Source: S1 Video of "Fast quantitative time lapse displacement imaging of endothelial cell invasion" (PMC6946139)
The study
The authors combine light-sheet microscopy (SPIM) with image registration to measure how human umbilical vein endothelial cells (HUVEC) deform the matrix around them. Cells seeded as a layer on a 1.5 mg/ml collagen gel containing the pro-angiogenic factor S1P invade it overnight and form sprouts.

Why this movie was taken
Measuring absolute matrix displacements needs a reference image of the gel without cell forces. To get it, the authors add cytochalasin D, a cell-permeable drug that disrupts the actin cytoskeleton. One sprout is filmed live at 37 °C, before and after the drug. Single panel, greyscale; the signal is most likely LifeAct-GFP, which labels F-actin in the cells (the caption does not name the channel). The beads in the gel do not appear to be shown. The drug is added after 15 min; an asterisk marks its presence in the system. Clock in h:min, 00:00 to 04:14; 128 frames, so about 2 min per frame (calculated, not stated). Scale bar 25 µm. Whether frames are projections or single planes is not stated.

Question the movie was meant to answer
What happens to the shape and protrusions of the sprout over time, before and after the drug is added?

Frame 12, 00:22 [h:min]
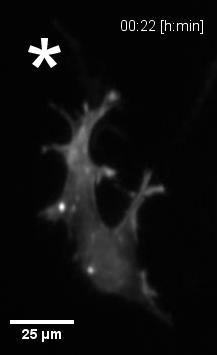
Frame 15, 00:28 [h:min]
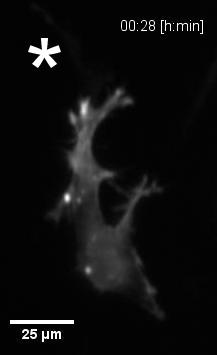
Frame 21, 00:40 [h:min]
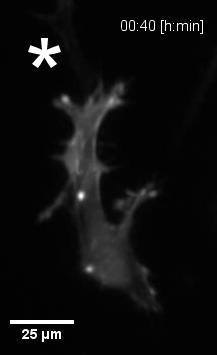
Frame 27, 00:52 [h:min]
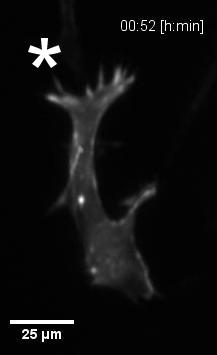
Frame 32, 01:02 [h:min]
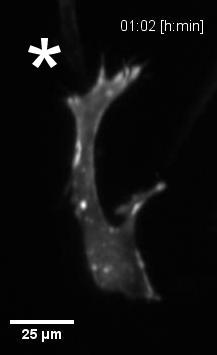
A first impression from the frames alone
The leading fork advances by roughly 16-23 µm with cytochalasin D present. Seen: after the drug marker appears, the fork tips keep splitting and growing. The upper branch ends well beyond any position reached before the drug, while the body stays put and the rear process withdraws. Known: cytochalasin D caps barbed ends and should block this kind of actin protrusion. Inference: either the effective dose at the tip rises very slowly, or the extension uses a route that tolerates capping, such as microtubules or pressure. A front that advances while the rear is lost is also polarised migration, not general loosening. Tilting of the arm into the imaged depth could add apparent length.

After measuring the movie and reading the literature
Sprout tip grows until the drug likely arrives
One blood-vessel sprout kept lengthening for about 70 minutes after an actin-blocking drug was put into the chamber and then stopped, close to the time the authors' own dye test says a small molecule takes to reach the cells.

What is untested comes first: nobody measured cytochalasin at this tip, there is no vehicle control, and the movie is 2D. Cause is therefore inferred, from one sprout.

The observation is real. Both tracked branches of the leading fork move forward, the upper ending about 16 µm past any pre-drug position and about 22 µm past frame 12. Actin-rich finger-like tips appear, split and lengthen. Frame drift after drug addition is below one pixel; tilting in depth cannot be excluded.

Timing decides most of the interpretation. The branches advance at 0.3-0.6 µm/min between 36 and 76 min, slow, and stop at 84-86 min, about 70 min after the marker. One branch then retracts 11 µm and everything is still by about 130 min. The source paper measured penetration of a small dye in this set-up: turning point about 60 min on average, median about 73, five experiments. It marks drug at 15 min and expected relaxation at 75 min, and matrix displacements stay flat until about 60-75 min in four experiments. In Fig 2g another sprout starts shortening about 70 min after drug. So the asterisk most likely marks drug in the chamber, not drug at work in the tip. This is the first reader's 'slowly rising dose' alternative; the 'capping-tolerant route' is not needed.

The other movies give mixed support. S2 is the same acquisition, matching at 0.998-0.999; the authors show it as fast sprout dynamics without naming the drug. Its two neighbours differ: one advances about 23 µm and stops by about 52 min, the other shortens from about 24 min. In S5, an independent sample with drug at 135 min, one of three trackable tips advances past addition until it leaves the volume, one retracts, one hardly moves. Over six tips, three advance, two retract and one is static: asynchronous behaviour, but no second example of the advance-then-stop pattern.

Evidence against my reading: the tip moves faster after addition than in the 14 min before; 9-12 µm of advance comes while the dye proxy is already rising; both neighbours stop or reverse early; and one S5 tip creeps forward until 93 min after drug. These lower my confidence to about 82%. Endothelial advance under actin inhibition is known in zebrafish, so a residual capping-tolerant part is possible, at about 7%.

'Polarised migration' is weak: the rear withdrew mostly before 36 min and was partly regained. The result is largely ordinary growth during a penetration delay the authors documented.

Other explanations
1. Capping-tolerant growth (microtubules, hydrostatic pressure), about 7% as main cause. For: such routes exist elsewhere; late advance overlaps the rising proxy; S5 t2 creeps forward late. Against: F-actin-rich finger-like tips form and split during the advance; growth stops and one branch reverses near expected arrival. No test possible here. 
2. Tilt or z-shift into view, about 6%. For: only 2D data; projection not stated for S1; stage or medium disturbed at 14-16 min. Against: advance is gradual, starts about 20 min after the disturbance and includes new branches; frame drift at most 0.6 px. Untested in 3D. 
3. Passive recoil of the matrix, about 4%. For: the gel relaxes under drug. Against: advance precedes average relaxation (S4 Fig d), and 16-22 µm exceeds the 1-6 µm displacements reported. 
4. Segmentation or display artefact, about 1%: visible by eye, and N-tip traces at thresholds 20 and 30 agree on timing.

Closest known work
PMC6946139 (source, opened): nearest. Same cell, drug and set-up; its measured delay accounts for most of the advance. Left as new: only the tip numbers for one sprout. 
PMC11841990 (opened, matched passages): zebrafish endothelial tip cells still migrate, slower, under low-dose latrunculin B, with aquaporin-driven water inflow as a second mechanism. Same: endothelial advance despite an actin drug. Differs: in vivo, other drug, filopodia suppressed. 
PMC3534040 (opened, matched passages): EMT cancer cells in collagen extend microtubule-based protrusions partly or scarcely inhibited by cytochalasin B. Differs: cell type, drug, endpoint assay. 
PMC6244288 (opened, matched passages): blebbistatin induces dendritic protrusion in carcinoma cells; contractility loss, not barbed-end capping. 
PMC7345655 (opened, no cytochalasin match): sprout-matrix displacement imaging only.

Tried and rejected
Geodesic tracking at thresholds 30-40 fragmented. Template matching of S2 at a wrong scale failed, redone correctly. Body phase-correlation dominated by shape change, not used. First automatic traces of the S2 neighbours hit crop edges; redone, where the left neighbour is untraceable at some times at higher thresholds. S5 silhouette change stays at about 0.07 before and after drug: it fails to show any arrest, but it also rests on colour-rendered images and was not shown to detect a known arrest, so I do not count it either way. S5 t3 has jumps from disconnected pieces. Five searches surfaced no report of sprouts growing under demonstrated effective cytochalasin D.

